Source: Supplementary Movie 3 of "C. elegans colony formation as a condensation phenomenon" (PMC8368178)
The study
The authors place C. elegans (wild-type N2 Bristol) at various densities on agarose without added bacteria, film them, and track single worms to describe their motion and their interactions with colonies. "Colony" here means a dense group of worms, not the descendants of one founder.

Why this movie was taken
It illustrates the automatic tracking of dauer-stage worms (small, stress-resistant larvae) near an existing colony. One panel, false-coloured by the algorithm: the colony is yellow to orange, individual worms outside it are blue, the background is teal. Thin lines are worm trajectories, coloured blue at first and shifting to yellow with time. A red asterisk marks an event the algorithm called as a worm entering the colony. Objects are classed as worm or colony largely by area, so touching worms may be called a colony. The axes are in mm (field about 2.65 mm wide). The printed clock runs from 1 s to 249 s over 125 frames, about 2 s apart. The exact support (agarose pad or plate) is not stated for this movie.

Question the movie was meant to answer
How do individual dauer worms move around a colony, and how do they interact with it?

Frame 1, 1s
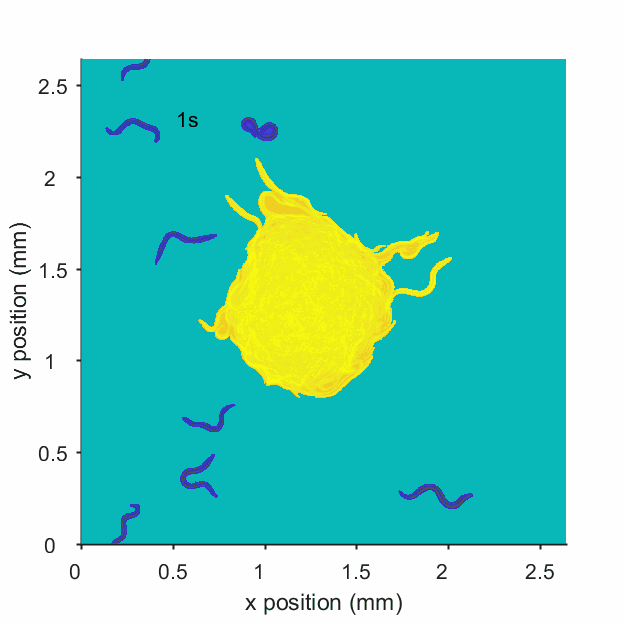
The system is a dense group of C. elegans dauers surrounded by a few lone worms. Dauers are an alternative third larval stage, induced by crowding pheromone, food shortage and heat. They are thin, with a sealed mouth and a tough cuticle, and they live on stored fat (PMC8607169). A crawling worm lies on its side in a thin water film and passes bending waves along its body by contracting dorsal and ventral muscle in alternation, reversing or turning sharply to change course. Contact, oxygen, carbon dioxide, pheromones and the pull of the water film could all influence joining or leaving. The tracking asks how lone worms move near the group and what happens when they meet it.

At the start the colony is already established, a compact mass just over 0.9 mm across, about two worm lengths (the free worms measure roughly 0.4 to 0.5 mm), with bodies too tightly packed to separate. Its rim is looser: some worms lie along the edge, one forms a loop, and several extend into open ground, though one frame cannot show whether they are arriving, leaving or probing. About eight objects lie free, most in crawling-like bends. One above the colony is coiled into two loops, perhaps a worm turning or stuck to itself by the water film. No tracks or entries exist yet.

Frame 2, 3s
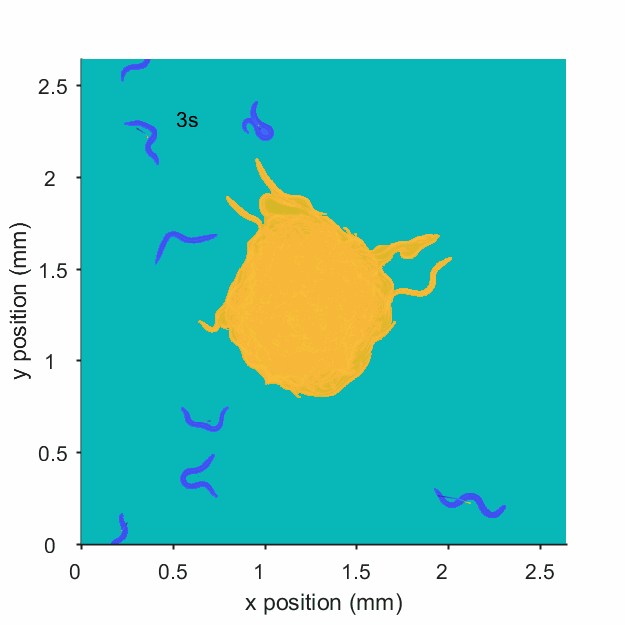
The lone dauers divide into movers and resters. The fastest, below and to the far side of the colony, travels about 0.2 mm in 2 s, nearly half a body length, while keeping its wave shape. That is what efficient crawling looks like, with little slip as the waves push against the surface film, and its path leads away from the colony. The upper-left worm advances around its own bend, and the one in the lower corner slides mostly out of view. The worm just below the colony shifts slightly, but its head cannot be identified, so forward and reverse are indistinguishable.

The coiled worm frees both ends and keeps one loop, which favours a single worm turning over a permanently stuck one. Three other lone worms hold their posture; dauers are known to rest for long periods, probably saving fat.

The colony's outline barely changes, apart from a small rearrangement at the looped worm on its left rim. The long protruding worms stay still, so they are neither joining nor leaving yet, and no entry is marked.

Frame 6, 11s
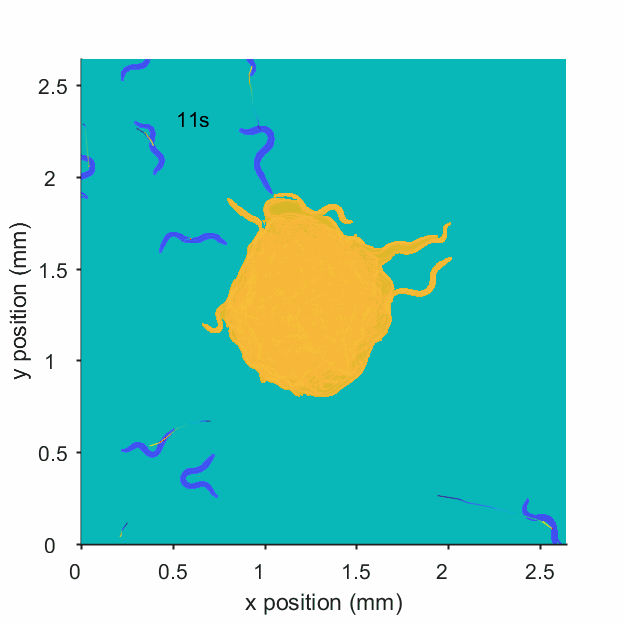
A dauer leaves the colony. The worm protruding from the top rim stays put until 7 s, bends its outer end at 9 s, and by 11 s has drawn nearly its whole body into open ground, its trailing end just at the rim. The outer end is probably the head, and the body waves must have overcome adhesion from the water film and neighbours. The single-worm label marks lost contact, so a thin link could persist. On the same rim another worm pushes out an end, and one in the right-hand protrusion extends further, so the edge seems mobile while the core holds.

The coiled worm straightens and crawls out of view, away from the colony, confirming a single worm making a turn. The worm below also leaves, covering about 0.35 mm. The fast worm at the far corner backs up along its path, probably a reversal. One former rester beside the colony shifts briefly, then stops, so its quiescence is interruptible. No entry is marked.

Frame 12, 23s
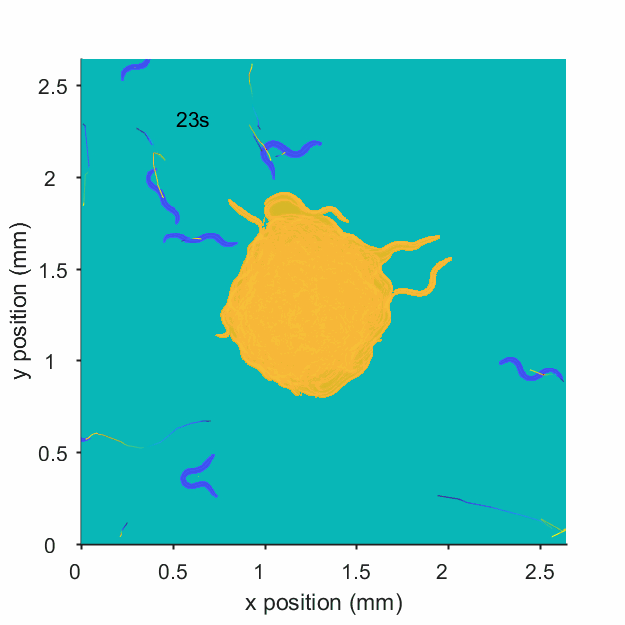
The departing dauer completes its detachment, then changes course in what looks like a reversal followed by a sharp turn. By 13s its trailing end is clear of the rim, and the worm, one of the largest in view at about 0.6 mm, advances until about 17s. It then backs up, and at 21s its rear end briefly touches the colony while its front folds into a hook. By 23s it is free again, its front pointing about sideways to its old path. In C. elegans, command interneurons switch the motor circuit into reverse, and a deep bend then reorients the head. The touch does not recapture it, so contact alone is not enough to hold a worm; the brief colony label is no entry.

The upper-left dauer swings its front end, then crawls toward the colony, and a new worm arrives fast from the far side, also heading inward. On the left rim, the hooked end mostly withdraws. The curled rester stays still. No entry is marked.

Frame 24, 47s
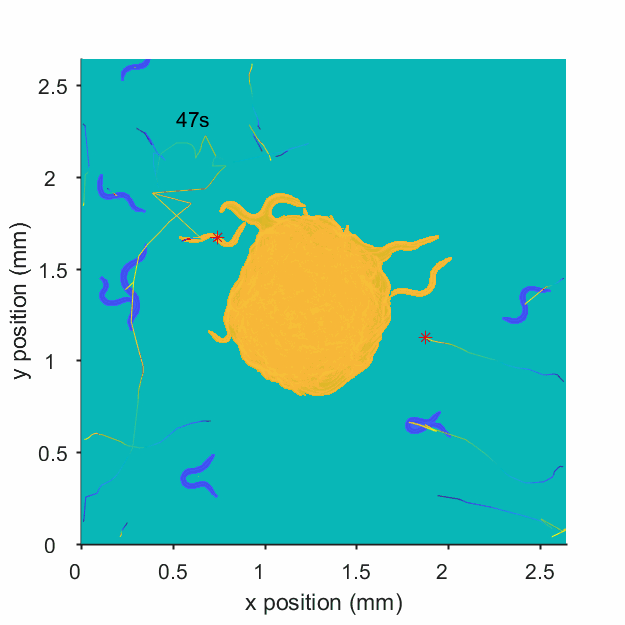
The colony gains its first convincing recruit. The dauer from the far side crawls nearly 0.6 mm inward from 23s to 31s, meets the rim by 33s, has only a short tip outside by 37 to 39s, and is no longer distinguishable from the mass by 41s. The entry mark appears at first contact, about 8 s before absorption. Its near-straight approach could reflect attraction, but chance would look the same. Continued forward crawling and water-film adhesion probably draw it in.

Approach does not guarantee joining. The upper-left worm backs away before touching the rim, and another newcomer folds into a tight turn about 0.3 mm short of it. The worm that left earlier meets the upper-left worm at 35s, yet they separate, so pairwise contact need not start a group.

The long-resting dauer bends its colony-facing end by 43s, as the worm that left earlier touches it, so gentle touch may have roused it; dauers are known to respond quickly to mechanical stimuli (PMC8607169). At 47s that end reaches the rim while most of its body lies outside; the entry mark records contact, not absorption. Nearby rim worms also rearrange, while the core holds.

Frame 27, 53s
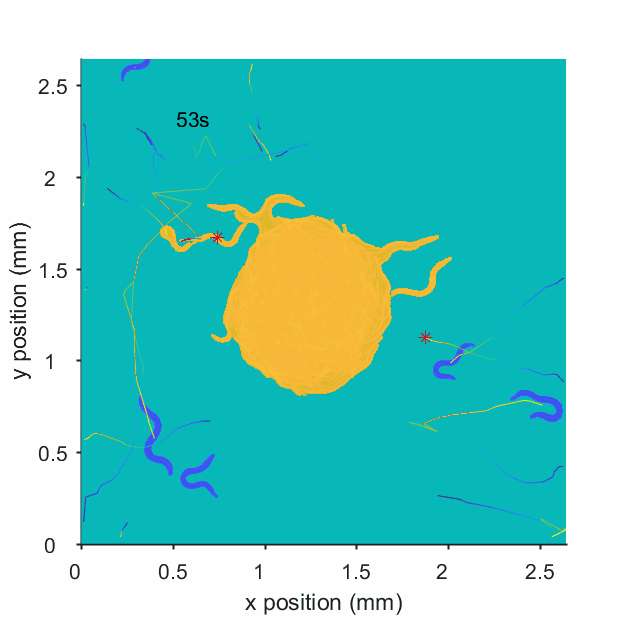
The colony gains contact through a chain of worms, without yet taking in a new body. The upper-left dauer resumes crawling inward, reaches the outer end of the former rester by 53s and overlaps it, with part of its own body curled into a tight loop. The former rester still holds its posture with one end at the rim, so the newcomer is labelled colony through a bridge. Whether it is being held by the water film or is turning away is not yet clear.

Elsewhere, encounters still end in separation. The touching pair parts: one worm leaves the field, the other crawls about 0.8 mm past the colony in 6 s. The worm folded short of the rim unfolds and crawls away, completing a strong reorientation. Another approaches from the same side, then slows and hooks its front, also about 0.3 mm out. Two bends at similar distances could reflect a chemical or gas cue, but chance suffices. One upper rim worm extends its free end; the core stays put.

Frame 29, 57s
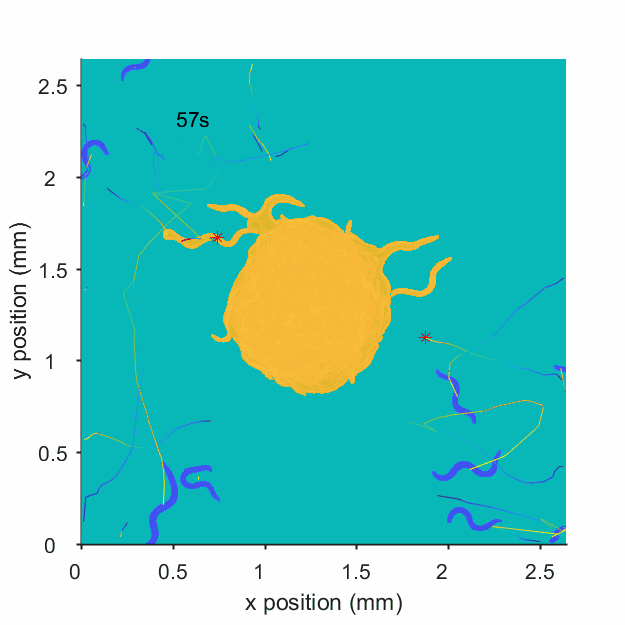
The newcomer at the colony's worm bridge stays engaged while it reshapes its body, and whether it will join or turn away is still open. Its loop frees an end at 55s, then tightens by 57s, leaving its body lying along the former rester in a thickened, crossing strand. Water-film attraction could zip the two bodies together, but the bending is probably active muscle work, as in a turn. Neither worm has been drawn into the mass.

Across the colony, the hooked dauer completes its bend and skirts past without approaching. The worm that had crawled outward makes a U-turn near the field edge and returns at about 0.2 mm/s on a path below the colony. Such a turn far from the rim weakens the idea of a fixed signalling distance; spontaneous reorientation fits as well. A new worm also enters low in the field, though its joined track looks like an identity swap.

The lower rester flexes one end as a neighbour crawls close by, perhaps disturbed by it. Rim worms push out short tips while the core holds.

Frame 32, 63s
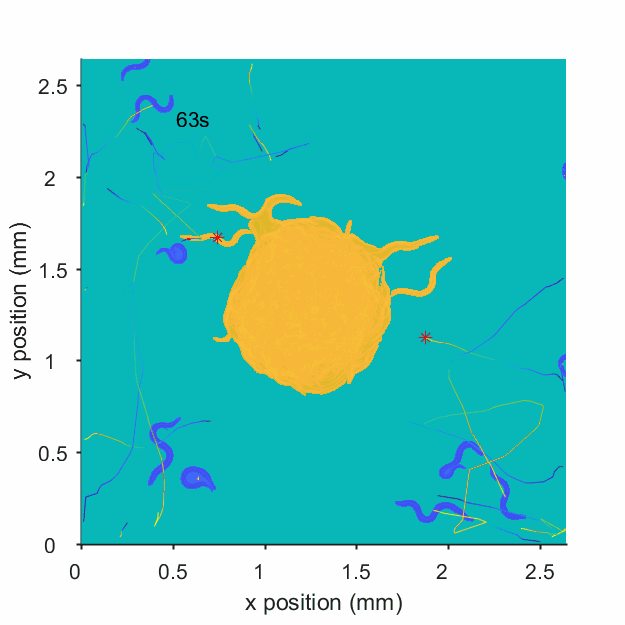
The dauer lying along the worm bridge leaves it. One end swings out sideways by 59s, the body curls beside the former rester by 61s, and by 63s it is free as a tight coil with one end protruding. Active bending probably overcame the water film's hold. The former rester stays attached at the rim, so the bridge lost only its outer member.

Two other worms also curl without touching the colony: the lower rester closes its hook into a coil, and the returning worm slows and folds its leading end into a loop. These look like deep reorientation turns, though film adhesion may help hold the loops shut.

The worm that skirted the colony keeps crawling away, about 0.6 mm in 6 s, and another crosses below at a similar or faster pace without turning inward. A large worm that had slid partly out of the lower edge comes back into view by 63s; its body size matches the dauer that left the top rim at the start, so it is probably that worm, now reversing. The returning worm's track jumps to a neighbour, an identity swap. No new entry is marked, and the core holds.

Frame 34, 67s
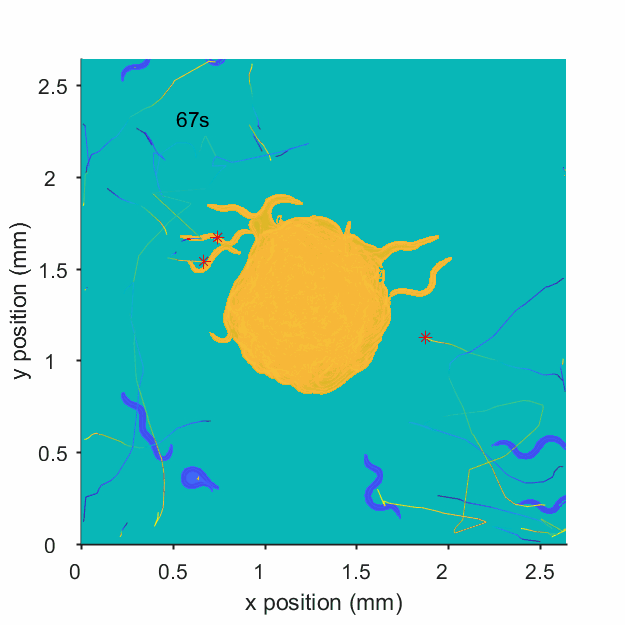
The dauer that had just freed itself from the worm bridge comes back, so its coil looks like a reorientation turn rather than a lasting departure. It opens into an arch by 65s, then crawls toward the colony and by 67s lies across the former rester, with its leading end a little short of the rim. The new entry mark therefore records contact with an attached worm, not absorption. Repeated contact could mean local attraction, but its short turns also keep it nearby by chance.

Other loops resolve differently. The returning worm below opens its loop and crawls outward until it is partly out of view, and a lone worm on the lower left folds sharply at 65s, then extends past the colony rather than toward it. Deep bends thus redirect worms both ways. Another crosser bends its leading end inward, still about 0.4 mm from the rim.

The lower rester stays coiled; on the rim, one tip withdraws and another hooks.

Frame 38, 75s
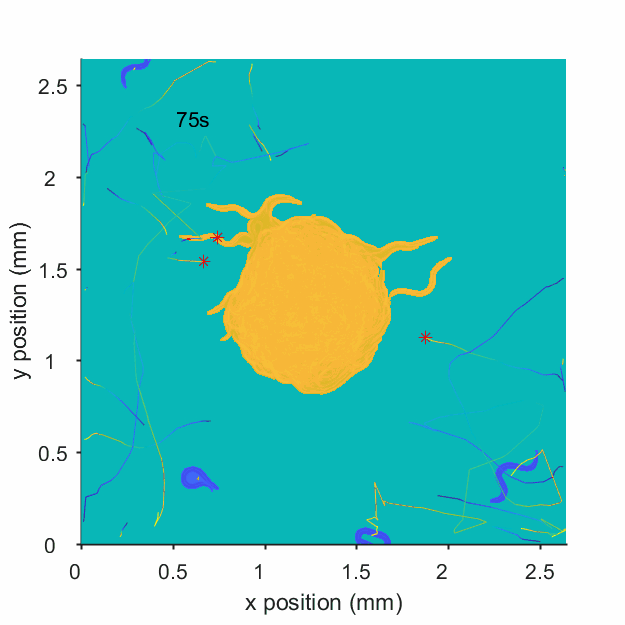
The colony probably takes in its second recruit. By 69s the dauer lying across the worm bridge has drawn most of its body up to the rim, and by 75s only the former rester's strand remains outside. The earlier contact mark was therefore followed by probable absorption, though overlap leaves some doubt about identity. Forward crawling probably did most of the work, with the attached worm perhaps guiding it. From 71s the rim beside the bridge thickens and a new tip emerges further along; this may be the recruit sliding along the edge, or a displaced resident. The older hooked tip mostly withdraws.

Elsewhere, turning disperses worms. The dauer below the colony moves outward, closes into a loop at 71s, then partly leaves the field, consistent with a reversal and deep turn. Another, farther out, coils by 69s and reopens by 75s on a course that misses the colony. The lower-left worm crawls out of view, while the coiled rester stays still.

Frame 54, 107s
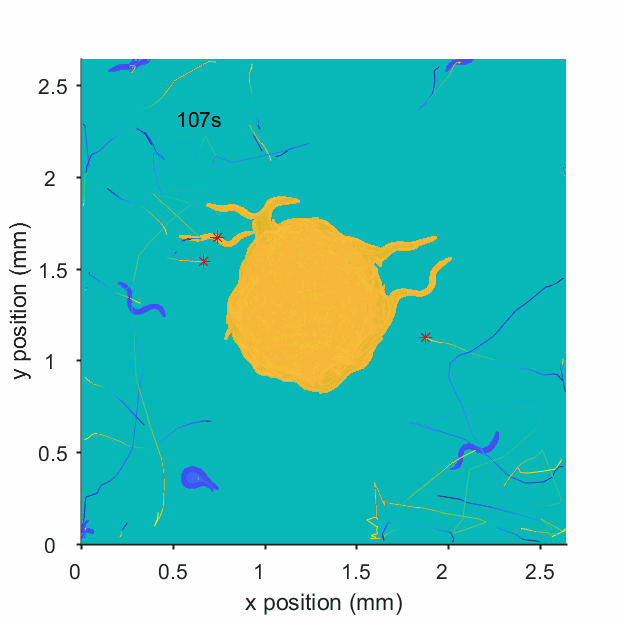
The colony neither clearly gains nor loses a worm, but its edge keeps working. On the bridge side, residents push out short ends and draw them back: one retracts by 81s as the rim beside it bulges, another hooks outward around 85s and shrinks by 107s, and a third emerges beside the bridge at 91s to 97s and is gone by 101s. A similar tip comes and goes on the opposite rim. This looks like worms sliding along the edge and turning back, perhaps because the water film and neighbours favour staying. The long protruding worms, including the former rester, hold their postures, so the active and quiet states coexist at one rim.

Outside, a newcomer unfolds from a bend toward the colony by 91s, then backs almost out of view by 101s, still about 0.5 mm short. The lower-far worm folds and leaves the field. By 107s one worm crosses below and another heads inward from the bridge side, about 0.35 mm from the rim. The coiled rester stays still.

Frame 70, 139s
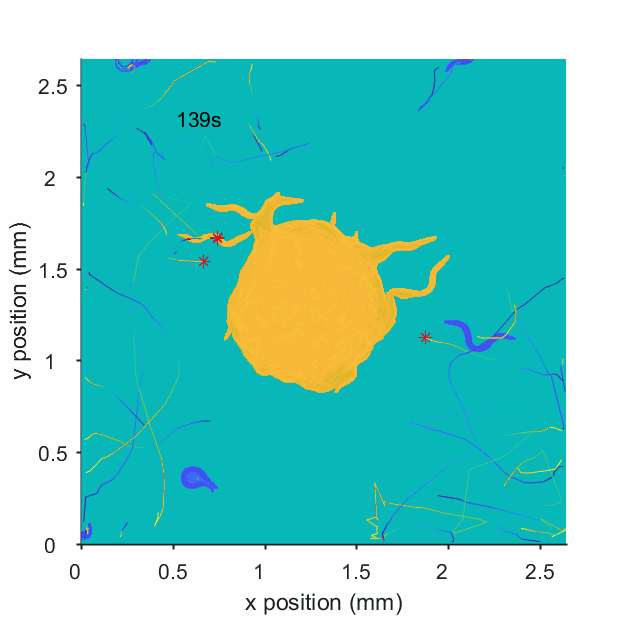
The colony makes no clear gain or loss, while two lone dauers change course near it in different ways. The bridge-side worm I described as heading inward at 107s instead steers along a smooth arc, passes about 0.2 mm from the rim at 111 to 113s, and crawls out of view by 119s. No stop or fold is seen, so gradual steering by biased body bends probably carried it past. On the opposite side, a worm enters by 123s, climbs alongside the colony, folds its front into a loop at 133s, and by 139s is crawling inward, its leading end about 0.3 mm short. This looks like a deep turn that happened to point it at the colony, or an attraction response; one turn cannot tell.

The compact core now covers about 5% less ground than at 75s although no worm is seen to leave, so members are probably packing closer or overlapping more. Residents keep pushing out short tips along the upper and lower rim. The former rester switches to single at 127s and flickers between labels without visibly moving, so its link to the rim is probably thin; the flicker at 133s adds another entry mark to a motionless worm. The coiled rester stays still.

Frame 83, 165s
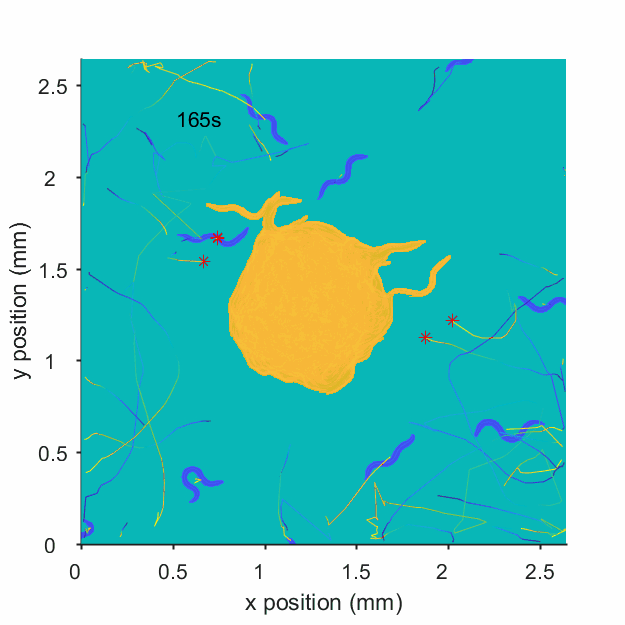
The colony loses a second member. At 161s the top rim is smooth, by 163s a worm reaches about 0.4 mm outward with its rear still at the rim, and by 165s it lies free about 0.1 mm beyond. Almost a whole body slides out within 4 s, so forward thrust clearly overcomes whatever holds it. A short resident tip remains near the exit.

The inward-crawling worm from 139s does not join. At 141s it touches the outer part of a protruding resident, earning an entry mark, slides along it at 143s, and by 145s a worm of the same size is free beyond it. Contact with a rim worm again fails to capture, probably because continued thrust overcomes adhesion.

Below, a newcomer comes within about 0.15 mm of the rim at 159s, then backs out, while a second passes obliquely about 0.4 mm away. Another, unfolding at the upper edge, crawls inward to within about 0.3 mm by 165s. The coiled rester opens by 151s but stays in place.

The former rester is labelled single from 145s. It keeps its posture while the rim beside it draws back slightly, so its thin link has probably broken. Other rim tips withdraw.

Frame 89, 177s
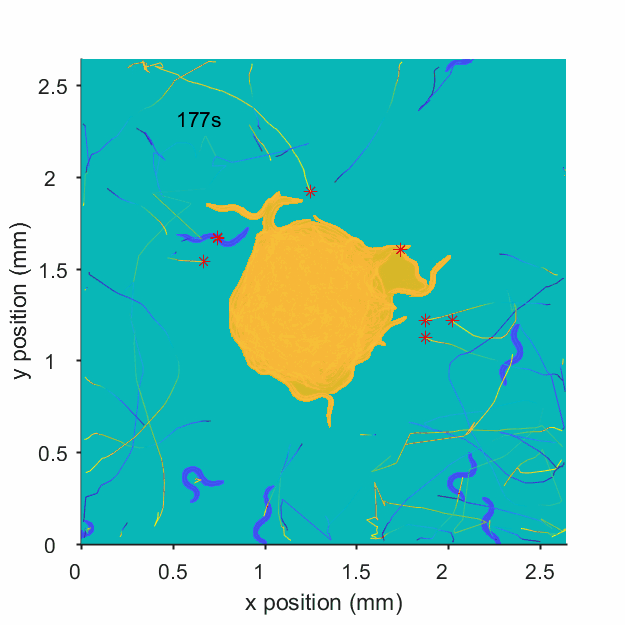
The colony turns over quickly: three lone dauers join within about 6 s, and one resident probably leaves. One recruit crawls in from the side opposite the former rester at about 0.16 mm/s, touches the rim by 171s and leaves only a short tip outside. The worm from the upper edge is at the top rim by 173 to 175s and nearly absorbed by 177s. Both keep crawling after contact, so active thrust probably pulls them in. The dauer that left the top rim crawls out of view, confirming its departure.

At the lower rim, a crawler meets an emerging resident tip at 173s. By 175s a long worm stretches from the rim back along the crawler's path and is being drawn in, while another is free and crawling away. The free worm is about 0.43 mm long, the crawler about 0.53 mm, so this is most likely an exchange: the crawler joins as the resident leaves. No entry is marked there. The crawler had just crossed a backing worm without the pair sticking.

From 173s a worm slides out beneath the upper protruding strand and by 177s bridges to its neighbour. The mark placed on that strand at 169s followed no approaching worm and is therefore false, and the patch between the strands is probably enclosed ground filled in by the algorithm. Both resters stay still.

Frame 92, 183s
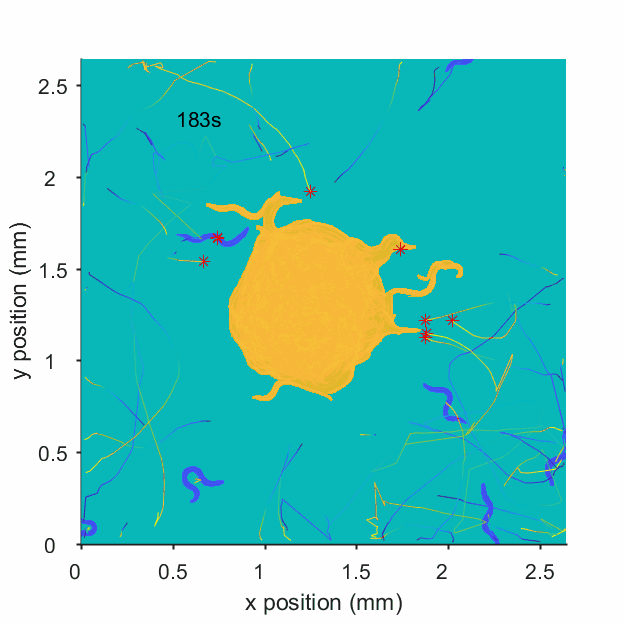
The colony takes in another dauer, its fourth recruit in about 12 s, all by different routes. This one had been crawling past on the side opposite the former rester and is probably the worm that crossed the lower crawler earlier, judging by its size. By 179s its body has backed slightly while one end swings toward the colony, which looks like a short reversal and turn. It then crawls straight in at roughly 0.1 to 0.15 mm/s, its leading end still about 0.2 mm from the rim at 181s, and by 183s only its rear protrudes. The entry mark is therefore genuine. Attraction could explain the run of arrivals, but so could random reorientation among the many worms crawling here.

A second worm follows, now about 0.3 mm short and slower.

The worm bridging the protruding strands lets go of the upper one by 181s and lies along the lower one, whose outer tip now forks into two ends. A resident has thus moved from one neighbour to another without leaving the colony, and the patch it enclosed opens to bare ground.

Lower-rim worms extend and withdraw ends, perhaps the crawler that just joined sliding along the edge; both resters stay still.

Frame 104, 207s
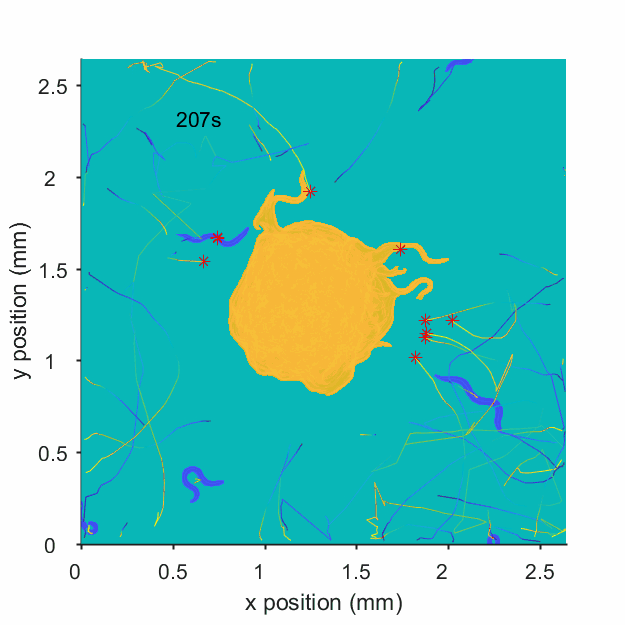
The colony takes in a fifth recruit, then loses a worm from the same stretch of rim. The follower touches the rim by 187s and is almost absorbed by 191s. A tip emerges there by 197 to 199s, reaches about 0.4 mm outward by 203s, and by 205s a free dauer lies beyond it, having left at roughly 0.12 mm/s. The leaver is about 0.57 mm long and covers some 70% more area than the 0.42 mm recruit, so the recruit did not simply turn back out; a larger resident left. Members are exchanged at this rim, with active crawling able to overcome film and neighbour adhesion, but this does not show one worm joining and then leaving.

At the upper-left rim, one arm shrinks and vanishes while the opposite arm lengthens, so a single worm is probably sliding across the stalk, though two could be involved. On the other side, protruding residents meet at about 191s, enclosing bare ground the algorithm fills in, then separate: one stretches outward, the other loops and reopens. Both resters stay still.

